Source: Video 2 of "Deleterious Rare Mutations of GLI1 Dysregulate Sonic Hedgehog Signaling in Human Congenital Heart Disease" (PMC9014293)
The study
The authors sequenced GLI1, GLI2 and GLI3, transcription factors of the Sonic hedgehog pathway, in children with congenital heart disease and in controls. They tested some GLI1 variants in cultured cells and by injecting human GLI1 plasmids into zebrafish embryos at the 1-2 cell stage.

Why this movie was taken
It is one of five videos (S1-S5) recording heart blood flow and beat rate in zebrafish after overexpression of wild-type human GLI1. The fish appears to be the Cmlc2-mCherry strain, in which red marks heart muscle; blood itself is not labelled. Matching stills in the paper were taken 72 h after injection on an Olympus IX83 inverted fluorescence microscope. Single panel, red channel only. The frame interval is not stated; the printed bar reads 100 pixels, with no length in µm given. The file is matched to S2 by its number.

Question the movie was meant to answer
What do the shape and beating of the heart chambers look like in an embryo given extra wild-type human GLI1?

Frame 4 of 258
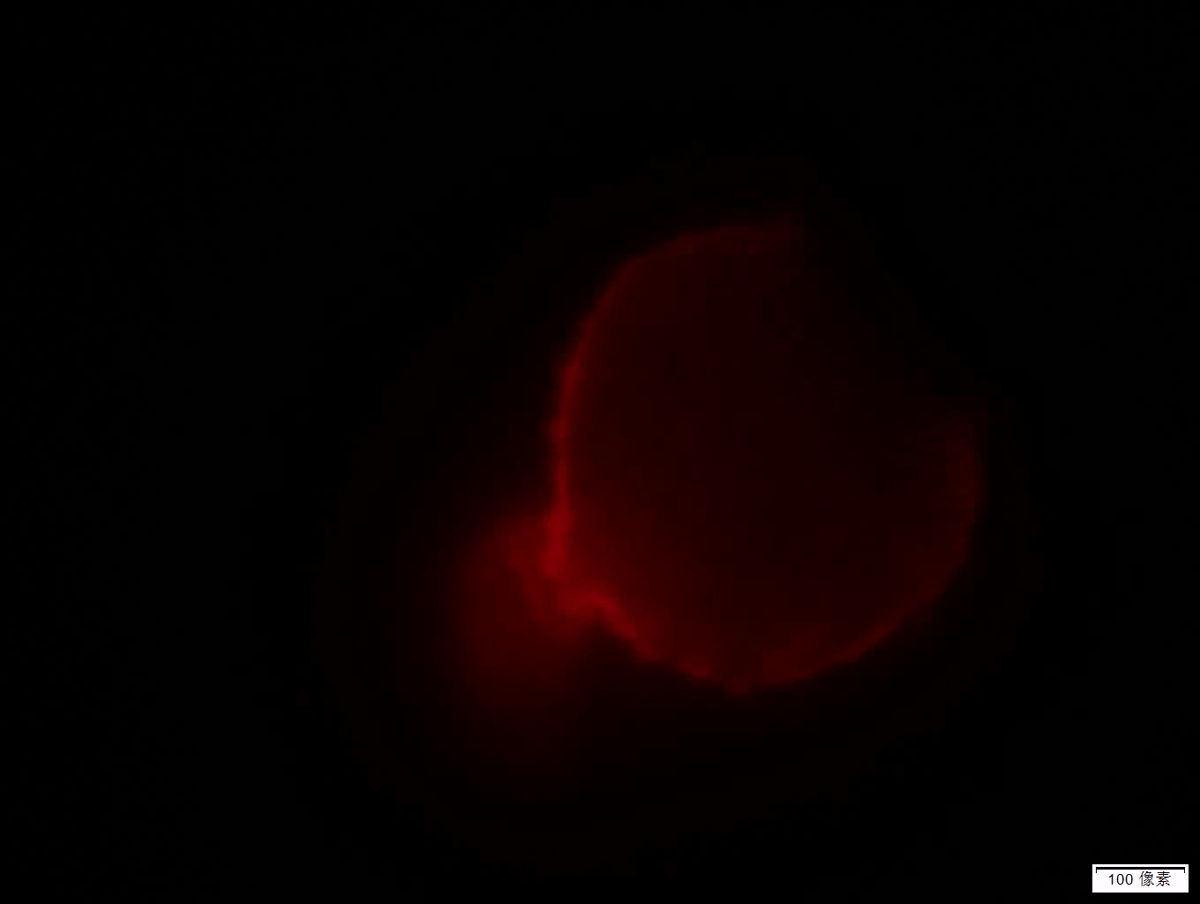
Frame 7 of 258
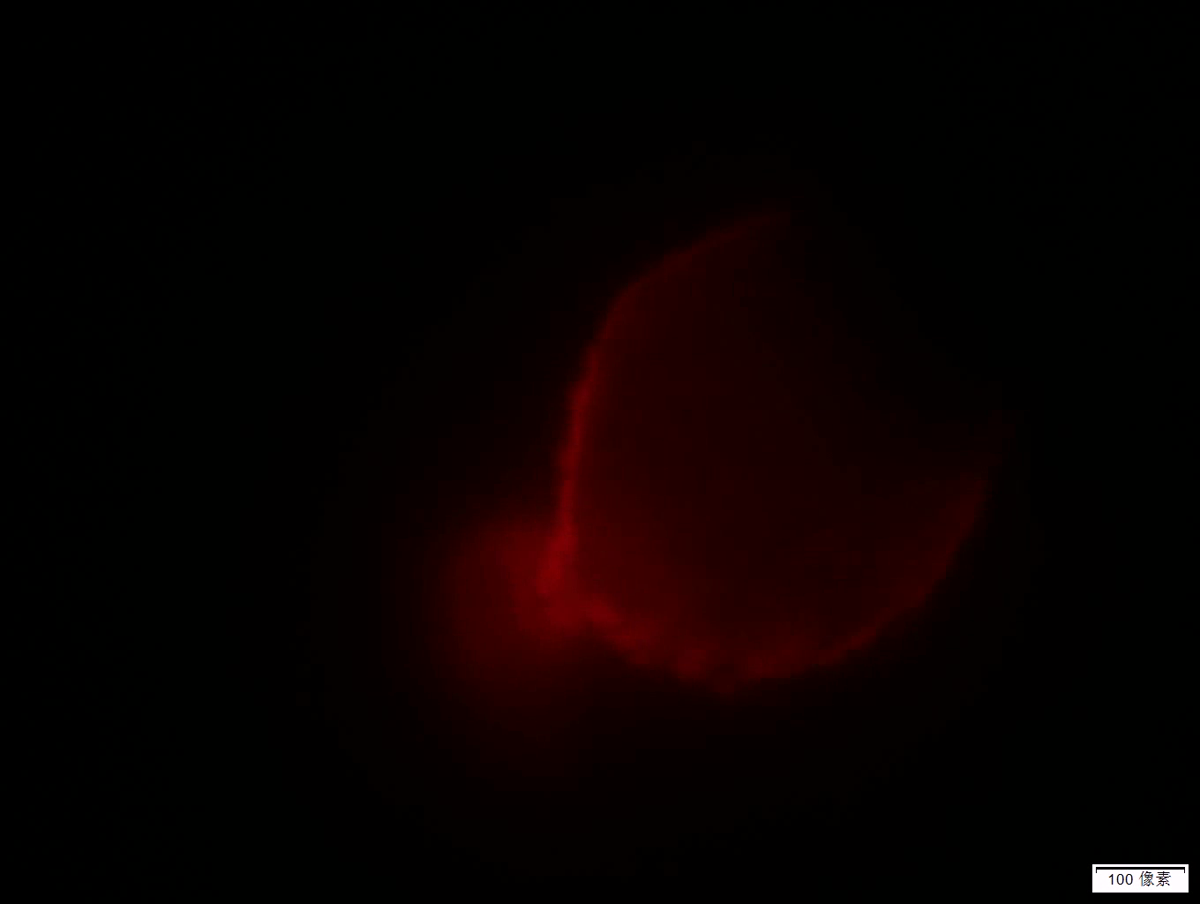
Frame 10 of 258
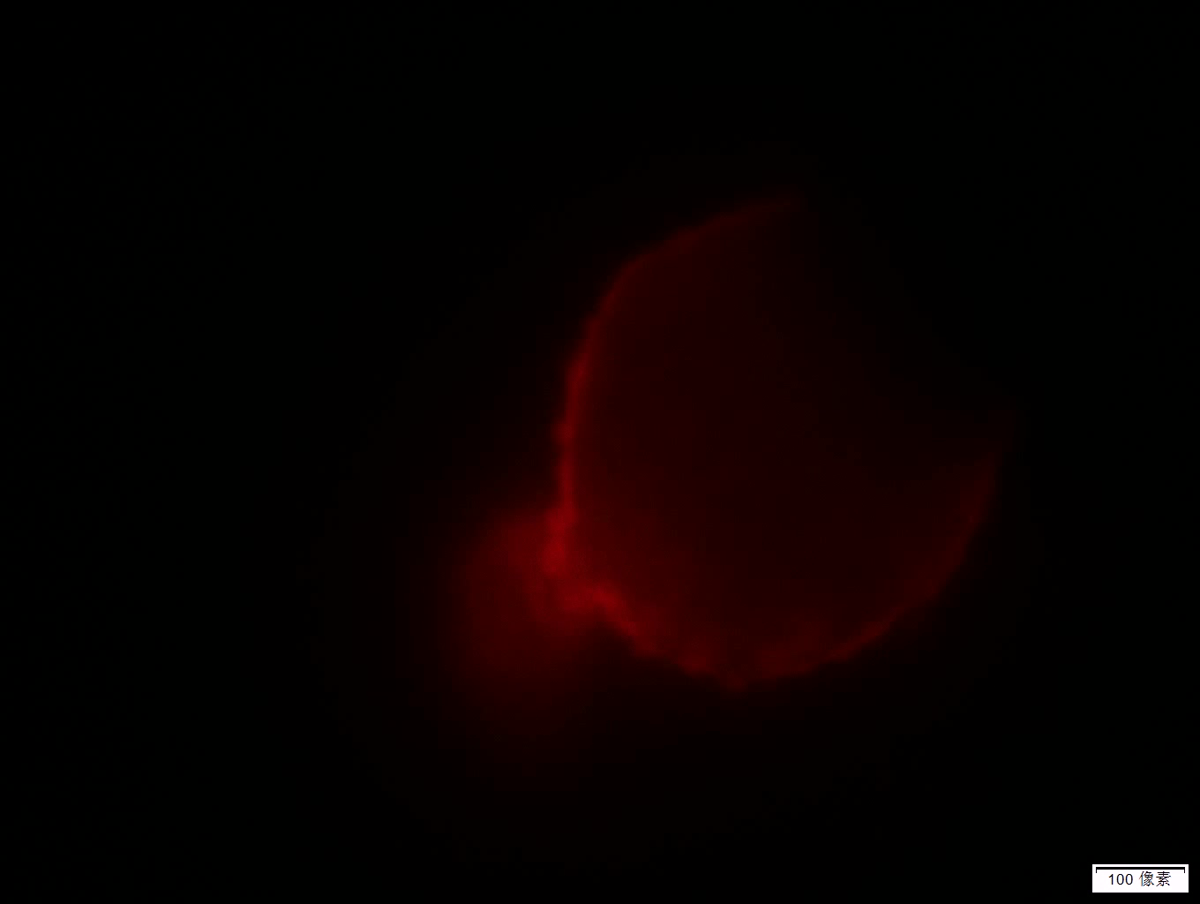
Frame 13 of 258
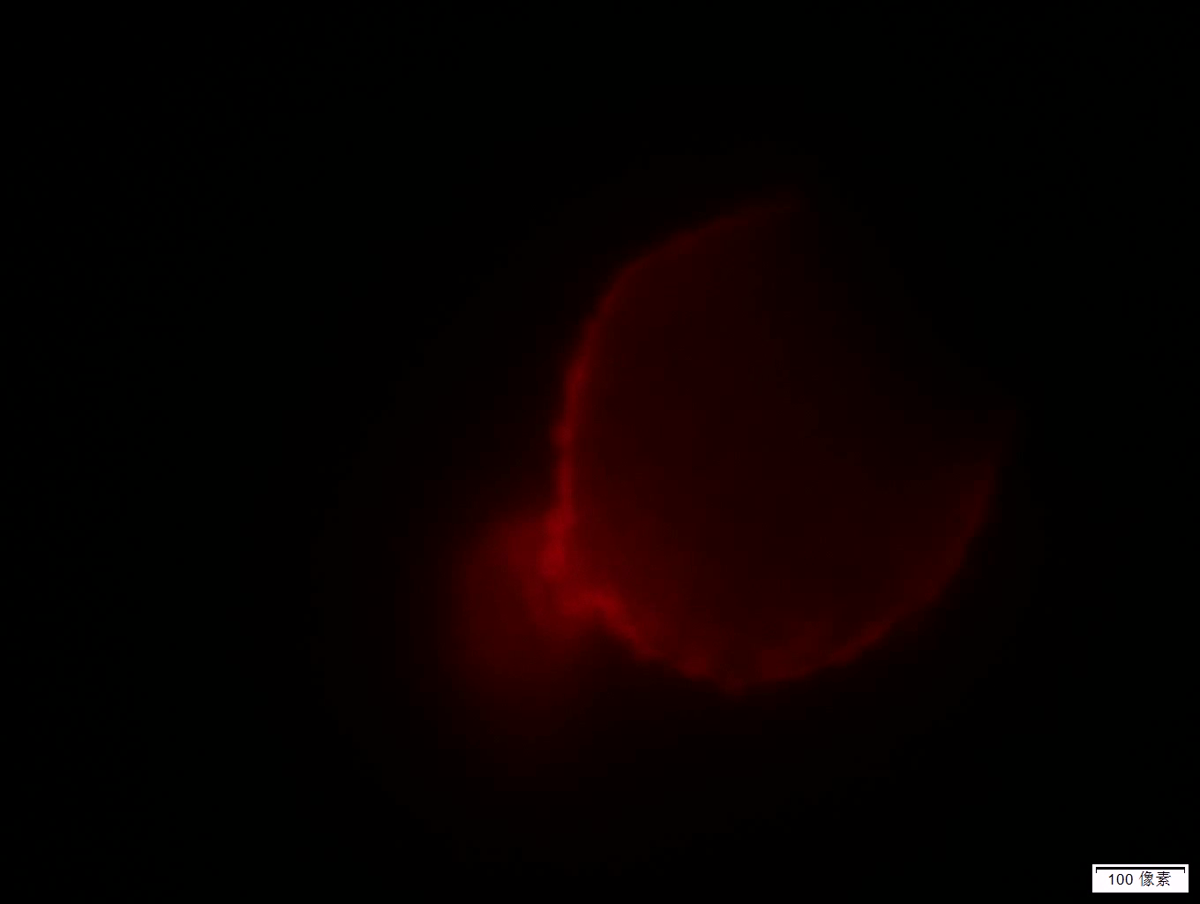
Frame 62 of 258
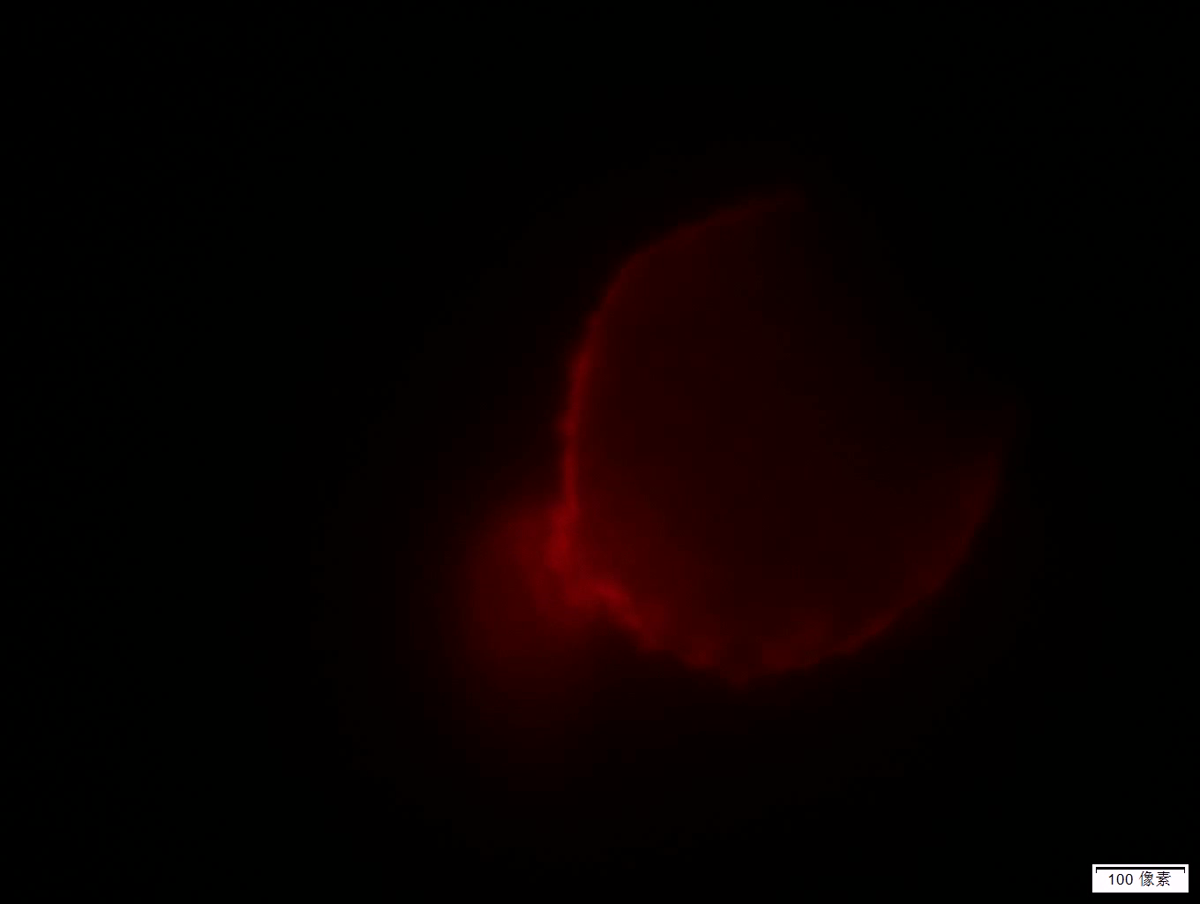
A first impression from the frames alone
Inflow-end muscle relaxes before fold-end muscle has finished contracting, so the whole chamber is never small at once. Frames 52, 67 and 103 show the inflow free walls drawn in and straight. Frames 7, 30, 81 and 118 show them bowed out again while the lower wall beside the fold is still raised, thick or only partly recovered. The contraction therefore resembles a short travelling band rather than a squeeze of the whole chamber. In hearts generally, ejection is best when most of the chamber is shortened together. Here, blood could slosh back into the re-expanding inflow end or regurgitate toward the sinus venosus, which would help explain the persistently large outline without weak muscle. Slow conduction, unusually brief contraction or a stretched, longer path could each produce this. Backflow is inference, because blood is not labelled.

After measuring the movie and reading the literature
Heart chamber contracts as an inflow-to-fold wave
In this enlarged zebrafish heart chamber the muscle at the open end tightens and relaxes before the muscle near the fold, as expected for a travelling heartbeat; in 15 of 21 beats most of the wall is at least half drawn in together, but no sampled frame shows every part drawn in at once.

What could not be tested comes first. No normal heart in this set is sampled finely enough, the frame interval is unknown and blood is unlabelled. So neither an abnormal delay nor backflow can be shown or excluded.

What is seen is a sequence. The large thin-walled chamber contracts 21 times. After removing 58 repeated frames I measured inward wall movement on eleven lines. In uninterrupted beats (17-20, 79-82, 154-157) the free walls by the gap move in first, while the wall beside the fold is pushed outward by up to 41 pixels. One frame later both parts are in. One frame after that the free walls have mostly recovered and the fold-side wall is still raised. All 11 of 11 beats caught in more than one state follow this order and none reverses it; most other beats were caught in one state only. The first reader's sequence is therefore right, although frame 7 is not an example.

The claim that the chamber is never small at once needs narrowing. At half of maximum, 15 of 21 beats have a frame with at least seven of ten wall positions in together, including the reader's own frames 52, 67 and 103, and projected area is lowest there, 0.80-0.85 of rest. But the count depends on the threshold: 8 of 21 beats at 0.6, 2 of 21 at 0.7, and no frame has all ten positions in even at 0.4. On the left wall alone, inflow and fold-side never overlap at 0.6. The parts contract in overlapping turns; their peaks do not coincide.

The likeliest cause, inferred, is the ordinary atrial wave. In wild-type zebrafish activation runs from sinus venosus across the atrium to the AV canal, and muscle that starts first relaxes first. In S3 the fold-side wall is also last to relax, in 9 of 9 beats, though the neighbouring chamber may help hold it there; the open side leads visibly in only 3 of 9. S5 is inconclusive. The outward bulge suggests that passive stretch adds to the fold-side delay.

Backflow would not be remarkable by itself: regurgitation from atrium to sinus venosus has been measured in a larva about three days old.

The source paper mentions only abnormal blood flow and beat rate, with stills. Fig 5C labels this chamber V; its thin dim wall, its match to S3's chamber A and its wave direction suggest a swapped label, unproved.

Verdict: true sequence, probably ordinary, functional consequence untested.

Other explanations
1) Abnormally short or slow travelling band that impairs emptying (first reader). For: one-group-only frames in 16 of 21 beats; overlap only 8 of 21 at 0.6 and 0 of 21 on the left wall at 0.6. Against: most lines in together at half maximum in 15 of 21; no control, no blood signal. Untested rather than refuted. About 12%.

2) Passive mechanics: blood pushed by the inflow end first stretches the fold-side wall, or the neighbouring chamber moves the fold. For: outward bulge up to 41 px at onset; in S3 the fold adjoins the other chamber and stays displaced for 4-6 frames, which that chamber's beat could produce. Against: in S2 the lower wall far from the fold (B720, B800) also moves well inside rest by about 40 px and brightens. Likely contributes; as main cause about 10%.

3) Codec or sampling artefact as the source of the order. For: 22% repeats, clustered at beats. Against: uninterrupted runs 17-20, 79-82 and 154-157 show it. Below 3%.

4) Chamber identity, a separate question: Fig 5C labels it V. For: the printed label. Against: thin dim wall, same layout as S3 where the like chamber is labelled A, open-end-to-fold direction. About 15% that the label is right; identity was not tested by A-V timing, as the small chamber's signal is confounded.

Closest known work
Nearest: PMC2430899 (opened, passages): wild-type zebrafish calcium activation at 36-48 hpf goes from sinus venosus across atrium to AV canal. Same direction; differs in being calcium in normal hearts, earlier, not wall motion in a dilated chamber.

PMC4161048 (opened, passages): voltage and calcium mapping at 1.5-4 dpf; the action potential starts in the atrium, is slow across the AV canal, rapid in the ventricle.

PMC5946799 (opened, passages): in an about 3-day larva, regurgitation out of the atrium into the sinus venosus is measured, so the suggested backflow would not by itself be special.

PMC2773122 (opened, passages): retrograde flow before valves form, mainly at the AV canal.

PMC3751826 (abstract only): calls embryonic heart tube contraction peristaltic.

Left as new: only that the sequence is visible in wall motion in this one dilated GLI1-injected heart (and partly in S3), and the outward bulge of the fold-side wall at onset.

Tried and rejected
Polar outline tracing failed near the small chamber's glow and across the gap; replaced by fixed scan lines. Folding on one constant period failed in file and unique-frame time, so beats were compared by sequence of states; whether repeats replace lost real frames is unsettled. Lines beside the fold are confounded by bulge and glow and were kept out of the fold-side group. Small-chamber brightness peaks at onset because the large chamber bulges into that region, so it cannot give A-V order. S1 line shifts are unreliable at 4-5 unique frames per beat. S5 was first counted as a repeat and withdrawn after the per-beat check. S4 was seen only in frames 1-16 plus frame differences. One script ran out of memory, rerun.

